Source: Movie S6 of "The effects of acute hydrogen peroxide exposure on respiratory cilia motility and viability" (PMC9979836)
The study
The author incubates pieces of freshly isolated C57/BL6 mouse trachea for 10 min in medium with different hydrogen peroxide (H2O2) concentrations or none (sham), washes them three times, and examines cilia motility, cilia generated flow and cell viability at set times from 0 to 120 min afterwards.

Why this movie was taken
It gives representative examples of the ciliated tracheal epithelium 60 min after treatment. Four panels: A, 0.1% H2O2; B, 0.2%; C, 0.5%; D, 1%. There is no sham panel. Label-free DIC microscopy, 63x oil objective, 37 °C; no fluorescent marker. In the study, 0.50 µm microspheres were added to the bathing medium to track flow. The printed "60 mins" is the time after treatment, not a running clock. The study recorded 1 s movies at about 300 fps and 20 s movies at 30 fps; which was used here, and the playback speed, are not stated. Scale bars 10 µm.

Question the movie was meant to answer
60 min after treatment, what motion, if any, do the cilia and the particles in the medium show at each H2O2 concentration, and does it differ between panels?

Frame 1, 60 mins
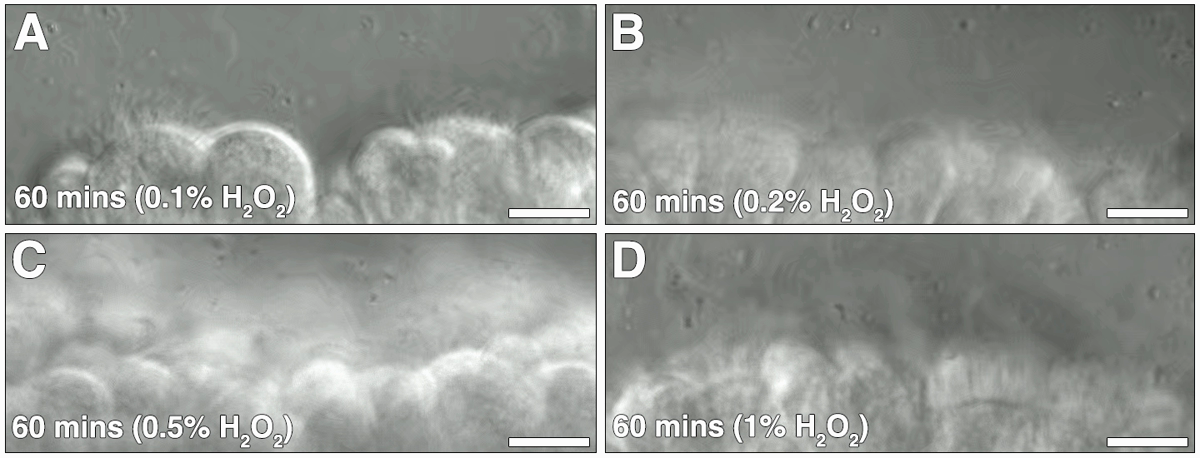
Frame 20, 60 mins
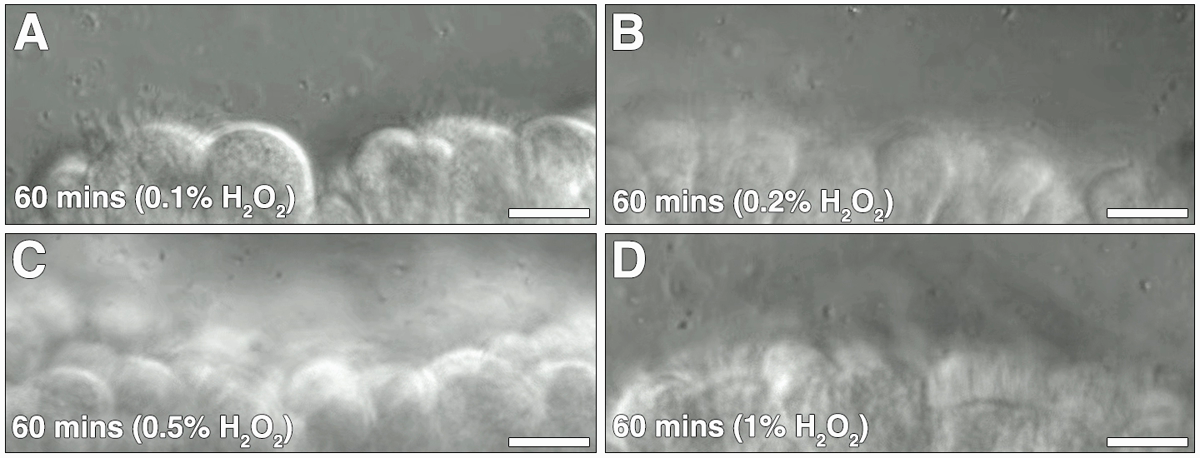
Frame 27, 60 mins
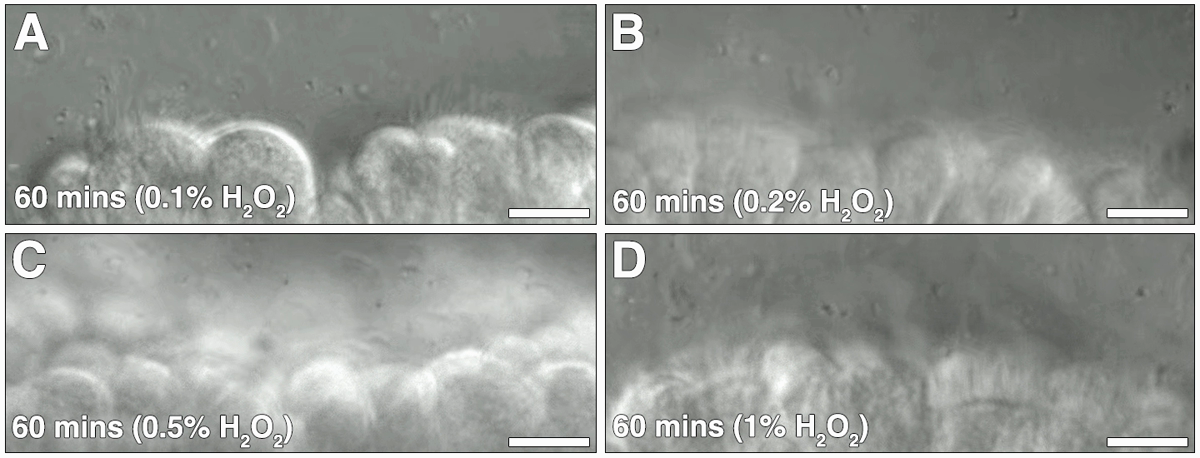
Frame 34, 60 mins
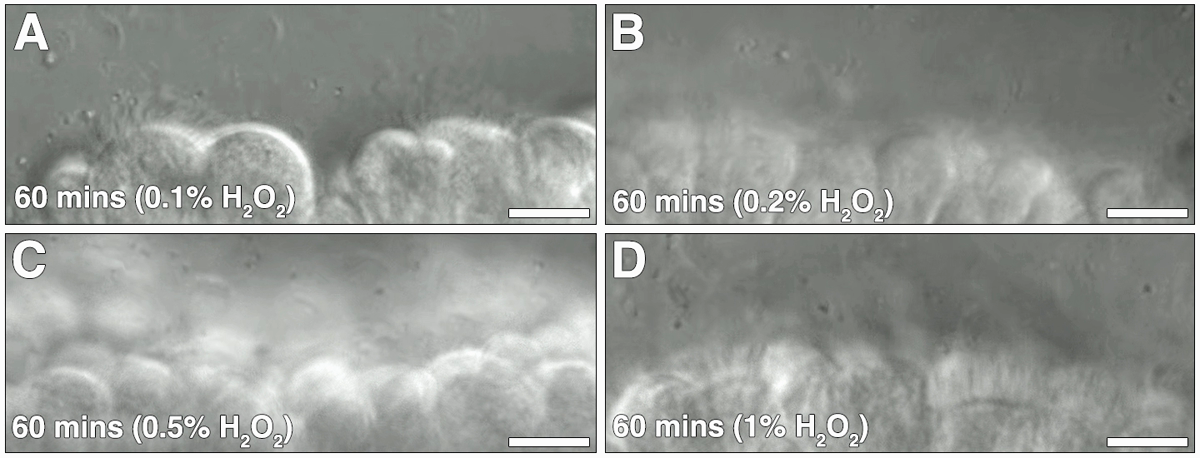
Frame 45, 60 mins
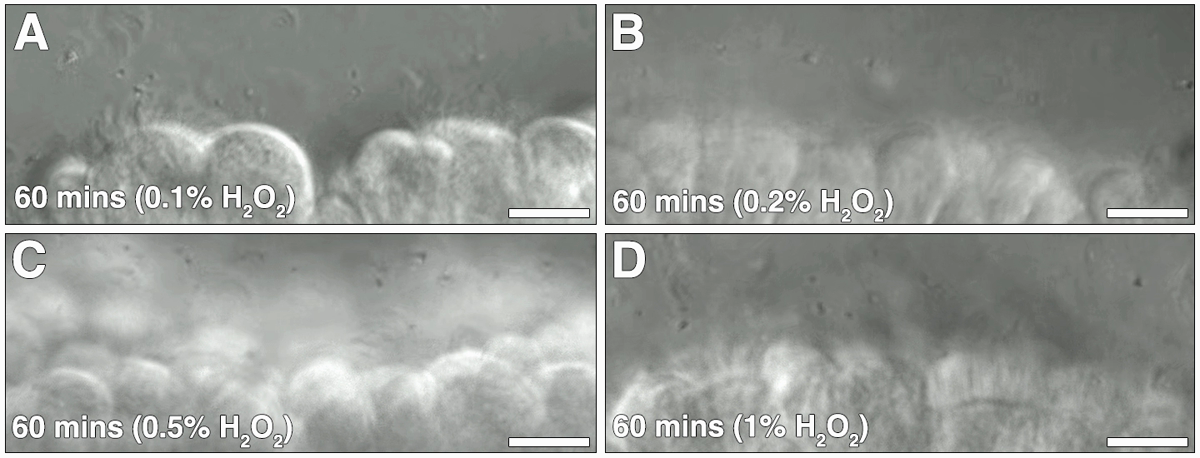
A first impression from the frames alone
Neighbouring cells flicker at different periods, which suggests beating without a shared rhythm. My notes record rhythmic flicker over single cells at 0.2%, with periods of about 2.5 to 4 frames that differ between cells, above stationary borders. Focus change, lamp flicker or playback would impose one pattern on all cells, so cilia beating separately on each cell are the better explanation. In healthy airway, neighbouring cells coordinate at least locally. Oxidant injury may therefore reduce coupling between cells, or lower each cell's ATP or dynein output to a different degree, before beating stops. That could weaken transport while a simple moving/not-moving score stays positive. Individual shafts are not resolved, the apparent periods may be aliased, and there is no sham panel, so normal variation between cells could give the same picture.

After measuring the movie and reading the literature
Neighbouring windpipe cells beat at different rates
One hour after 0.2% hydrogen peroxide, four of five sites examined along one mouse windpipe edge flicker at four different steady rates, but whether the peroxide caused this is untested, because untreated tissue beats too fast for this frame rate and one of four untreated panels shows differing rates too.

What decides the biological claim could not be tested: whether peroxide changes how cells keep time with each other. Sham tissue beats near 20 Hz, the film is sampled at about 30 frames per second, and the 300 fps files are not here.

What is seen is solid but small. In one field of 0.2% tissue, four of five apical sites hold a steady rhythm: about 0.335, 0.426, 0.250 and 0.410 cycles per frame, the last and the second barely separable. Each returns in both halves; water and cell bodies have none. The middle patch gives way to the right one within about 2 um. I planted one shared rhythm at four sites in dead 1% tissue: the method returned a spread of at most 0.029, against 0.176 here. So more than one rhythm is present. Cell identity and ciliary origin are inferred from position and size.

The clock is supported twice. Bead speeds fit the published flow at 30 fps, and patches just after 0.1% come out at 4.6-5.3 Hz against the published 4.9 Hz. Above 15 Hz, rates fold, so the true values at 0.2% may be 7.5-13 Hz or mirrors at 17-22.5 Hz.

Steady patches differing by more than 0.05 occur in 5 of 9 panels at 0.1-0.5% from 30 min on, 0 of 3 at 0 min, 0 of 4 at 1%, and 1 of 4 sham panels. At 0.2% that is 2 of 4 time points. The difference from sham is therefore not established. Several results go against uncoupling: neighbouring sham tiles differ more in apparent frequency than those at 0.2%, and short-range coherence is not lower. Both are weak, the first because of aliasing, the second because the measure misses patches I can see. Sham is less stable in time, which goes the other way, but equal jitter at 20 Hz would explain part of it.

I prefer uneven recovery of single cells, with normal variation nearly as likely and peroxide-caused uncoupling third. ATP and dynein are untested. The paper plots averages and viability only and already suggests impaired coordination as a hypothesis. Frequency patches are known in healthy zebrafish epithelia. What remains new is a sighting in mouse trachea after peroxide.

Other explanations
1. Normal cell-to-cell variation, easier to see where fewer and slower cells beat (about 35%). For: 1 of 4 sham panels qualifies; three of four sham maps are weakly reproducible (rho 0.18, 0.24, 0.28; the fourth 0.10, below null95 0.15); healthy zebrafish nose has frequency patches. Against: sham is less stable in time (0.22-0.26 against 0.58).
2. Aliasing explains the sham difference. For: equal relative jitter gives agreement 0.81 at 11 Hz and 0.57 at 20 Hz (CV 0.10, simulation). It can change the size and order of the rates in panel B but cannot create several from one.
3. Lamp, focus, playback or codec (under 3%): no common peak, no repeats in the frames used; the panel-wide water flicker lies at 0.5, so sham patches at 0.49-0.50 are the suspect ones.
4. Beads: low-frequency power in the water; rejected for the patches.

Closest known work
Nearest: PMC9940908 (opened), healthy zebrafish nose and adult brain: CBF heterogeneous, in stable patches, cells match their patch. Same pattern; differs in animal, no oxidant. Left as new here: only that such patches are visible in mouse trachea after peroxide, in 5 of 9 recovered panels, with no proven dependence on peroxide.
PMC4204823 (opened): Spag6-null mouse trachea, slower and unsynchronised beat; genetic cause.
PMC9178357 (opened): mouse airway; CBF needs sampling at 3-4 times the beat, which limits this movie.
PMC12566158 (opened): mouse trachea protocol; wild type expected to be synchronised; no map.
PMC6467870 (opened): human airway cultures; broad CBF distribution and coordination as a drug response.
PMC12649418: seen in search only, not opened.
No per-cell frequency map after H2O2 found; search limited to open PMC titles and abstracts.

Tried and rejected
My first patch map used a 0.2 cycles/frame cut-off: it flagged patches at 0.20-0.23 in 1% panels (up to 105 tiles) that are edge artefacts, and it could not see the 5 Hz beating at 0 min. Rerun with an edge guard and a lower cut-off: the 1% flags vanish except one of 40 tiles at 0.135 (120 min), and 0 min 0.1% shows three patches at 0.152-0.176, so 0 min is not without rhythm, only without spread above 0.05. With that cut-off 60 min 0.5% also has patches at 0.164-0.172. Planted common rhythms with CV 0.10 were missed altogether in 3 of 8 shared-clock runs, so an empty panel, sham included, is weak evidence of absence. Coherence against distance: uninformative on real tissue. Welch map and panel-median activity threshold: dominated by beads. Sham tracks few (1-7 per panel). s005 steps not measured.

